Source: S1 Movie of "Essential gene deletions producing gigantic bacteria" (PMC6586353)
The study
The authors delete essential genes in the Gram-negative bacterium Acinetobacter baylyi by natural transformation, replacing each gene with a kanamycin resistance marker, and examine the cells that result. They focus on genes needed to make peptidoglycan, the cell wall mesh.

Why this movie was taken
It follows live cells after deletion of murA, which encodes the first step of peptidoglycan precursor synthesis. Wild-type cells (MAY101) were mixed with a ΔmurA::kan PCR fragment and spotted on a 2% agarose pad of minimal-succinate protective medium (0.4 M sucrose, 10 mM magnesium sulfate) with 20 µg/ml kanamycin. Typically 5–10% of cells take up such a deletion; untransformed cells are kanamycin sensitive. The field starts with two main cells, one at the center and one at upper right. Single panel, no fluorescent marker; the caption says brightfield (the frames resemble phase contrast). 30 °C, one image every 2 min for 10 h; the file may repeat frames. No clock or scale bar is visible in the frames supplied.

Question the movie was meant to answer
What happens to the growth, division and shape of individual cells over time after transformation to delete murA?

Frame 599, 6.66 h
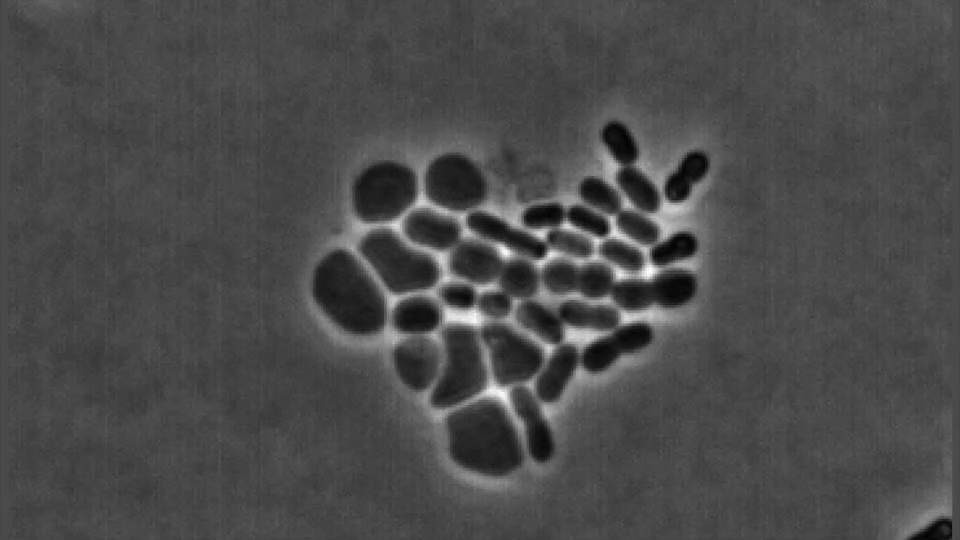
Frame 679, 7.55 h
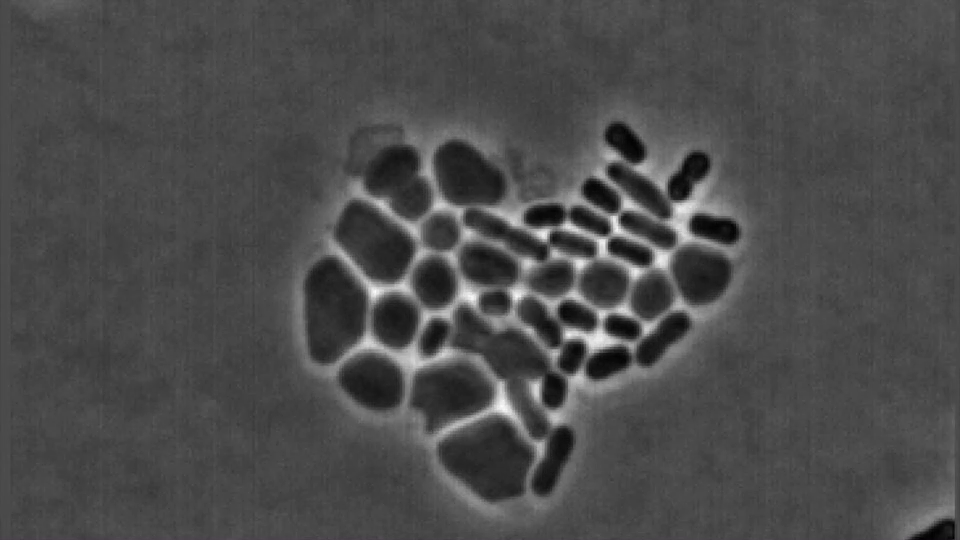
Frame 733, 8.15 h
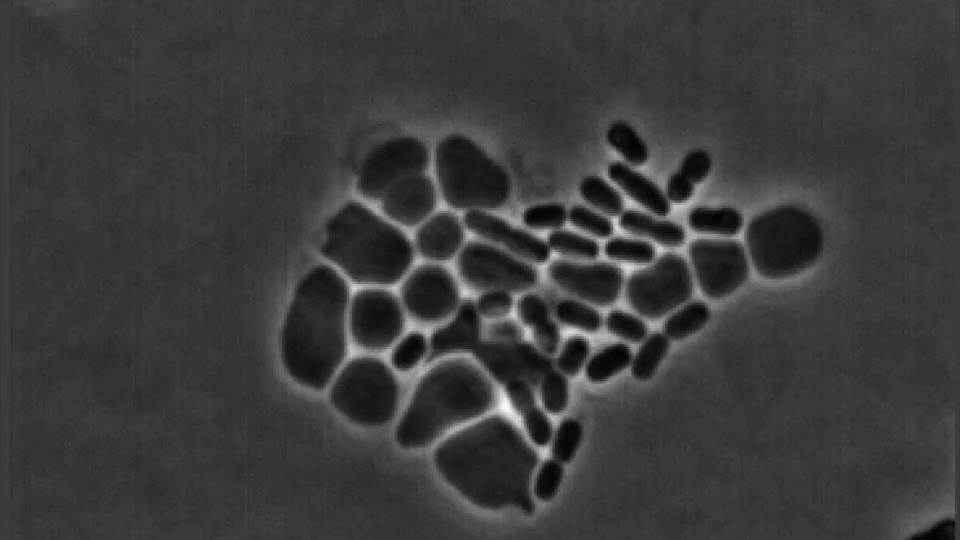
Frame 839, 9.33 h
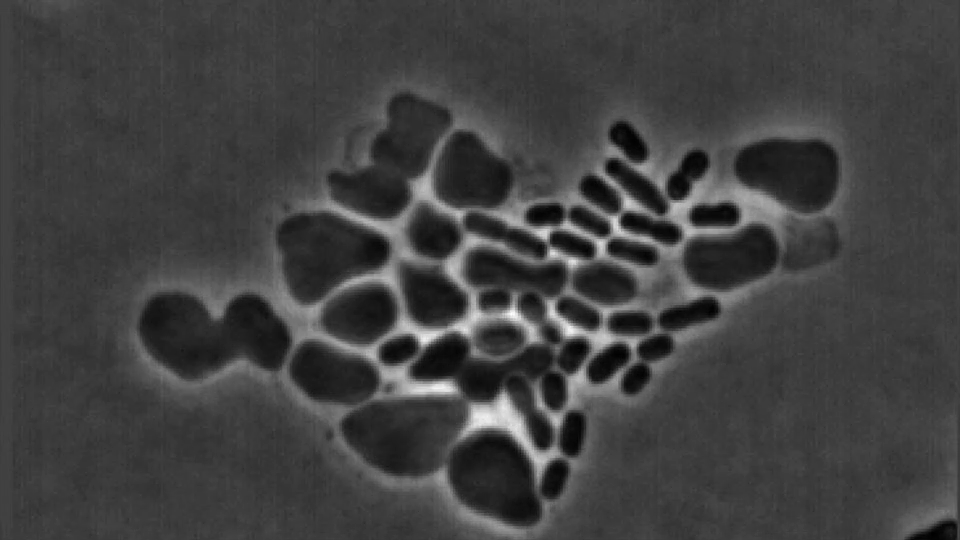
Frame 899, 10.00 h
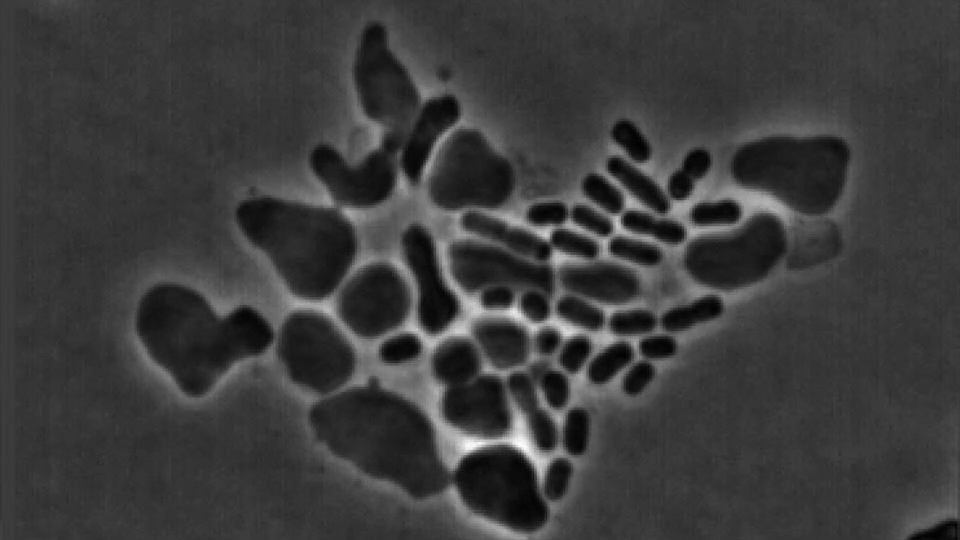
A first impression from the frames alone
A swollen cell throws out an arm that becomes a separate triangular body and later rounds up. Frames: the interior cell has a paler arm at 7.55 h, a triangle beside the parent at 7.71 h, both much darker by 8.15–8.56 h, and the triangle becoming a compact ovoid by about 9.33 h. Established: E. coli without murA, grown as L-forms, can protrude and split without the usual division machinery. Inference: this may be scission by extrusion between rigid rods, with walled siblings acting as the cutting edge. A thin bridge may persist, and the lasting dark triangle does not behave as a simple tense droplet.

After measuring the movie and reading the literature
Swollen bacterium throws out a lobe, separation unproven
One swelling bacterium that had lost a cell-wall gene suddenly pushed out a lobe that narrowed at its base within minutes and later rounded up, but the two parts never visibly came apart and no neighbouring rod was close enough to have cut them.

After murA is deleted, Acinetobacter baylyi cells exhaust their wall precursor, swell and become amoeboid. The first reader saw one interior cell throw out an arm that became a separate triangle and later rounded up. The arm, the triangle and the rounding are real. Separation is not shown, and the proposed cause, rigid rods slicing the cell, does not fit.

What was seen, in one event: a single outline at frame 675 becomes, in the next distinct image, a cell with a paler arm, while the field does not shift and the distant colony changes little. Together the two parts cover a third more area by frame 683. Their join narrows from 41 to 4 pixels in about eight minutes. The lobe, about a third of the total, darkens and ends as a rounded body touching its parent.

Did it separate? In 75 of 75 distinct frames over about 2.5 hours, a dark path links the parts. The same measure detects a real parting: a neighbouring swollen cell that constricts in two opens to the brightness of an ordinary gap by frame 671. A sealed contact pressed tight could still look dark, as a second constricting pair does. So a bridge, a seal, or two cytoplasmic lobes inside one outer envelope all remain open. The last resembles the source's S1 Fig.

Rods did not cut it. During necking none lies within 31 pixels of the waist, and the adjacent rod moves about 24 pixels as the arm arrives. A second giant extrudes a necked lobe onto open agar, with no rods at its neck, and also stays joined. The best account is sudden escape of cytoplasm from a weakened envelope, then necking; that mechanism is inferred. Leftover division machinery is possible, since two nearby swollen cells constricted.

The authors describe amoeboid growth, bursting, bridges and vacuoles, and state that giants do not proliferate. None of the figures that show murA deletion, Fig 3, Fig 4 and S6 Fig, resolves such an event. Nothing here contradicts their statement. The nearest work shows amoeboid E. coli in shallow chambers dividing at random positions; E. coli L-forms lacking murA divide by blebbing and fission, and A. baumannii spheres escape from one point. What is left is the time course of one lobe extrusion in one movie, ordinary in kind, with no other movie to test it.

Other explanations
(1) Rods as a cutting edge (the reader's reading): about 4%. At 677-683 the nearest rods are 31-38 px from the waist, at 689-699 35-44 px; the nearest cell of any kind is a soft giant 22-29 px below. The second example has no rods beside its neck. Crowding may steer the lobe. 
(2) Cytoplasm divided or retracted inside one outer envelope: about 18%. For: contact never opens; S1 Fig shows notched or divided cytoplasm in one outline and GFP-negative vacuoles; E. coli cytoplasm can split inside an intact outer membrane. Against: no enclosing outline is resolved here. 
(3) Residual division machinery: about 9%. For: 2 nearby moderately swollen cells constrict into paired rounded bodies at 603-641, and 1 of those 2 pairs opens measurably by 671. Against: this event starts as an irregular pale arm, not a midline furrow. 
(4) Two overlapping cells from the start, or a ghost: about 4%. One outline at 601-675, though a ghost disappeared under the parent at 585-593.

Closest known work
Nearest: PMC7991099 (opened, passages): E. coli under fosfomycin or penicillin in shallow chambers becomes amoeboid and divides at random positions; trapping by the ceiling is suspected to matter; cytoplasm can split inside an intact outer membrane. Same: amoeboid wall-deficient Gram-negative cell under confinement. Different: antibiotics, anaerobic, E. coli, real division. 
PMC6586353 (opened): the source; amoeboid growth, bridges and vacuoles reported, this necking not. 
PMC4244569 (opened, passages): E. coli L-forms, including chromosomal murA deletion, proliferate by blebbing, tubulation and fission without FtsZ. 
PMC7448848 (opened, passages): A. baumannii under meropenem, one-point escape and transient protrusion. 
PMC7434903 (opened, passages): B. subtilis L-forms; narrow channels suppress division, against simple squeezing as the cutter. 
Left as new: only the time course of one lobe extrusion and necking in a murA-deleted A. baylyi cell.

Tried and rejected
Splice, drift or focus jump. Rods as cutters. Visible separation (against the positive control). 
Correction: the 'upper pair' values of 1.46 at 641 and 1.43-1.45 at 635-641 joined cells that were not sisters; a check re-identified the sisters and a check replaced those values: upper pair 0.81-0.85 at 617 and 641, middle pair 1.42 at 671. 
Against my reading: straight-line profiles through the event peak at 1.15 (699) and 1.39 (743), higher than the path barrier, because a straight line can cross the bright notch beside the contact. 
Not used: parent at 711 (1496 px) and 831, big cell at 811-831 (watershed leaks); path values at 735 and 761 in a check (poor seeds, replaced by). Summed optical density of lobe plus parent was not conserved (827 at 675, 678 at 677, 1185 at 699), so phase density was not used as a mass measure. No length scale was calibrated.

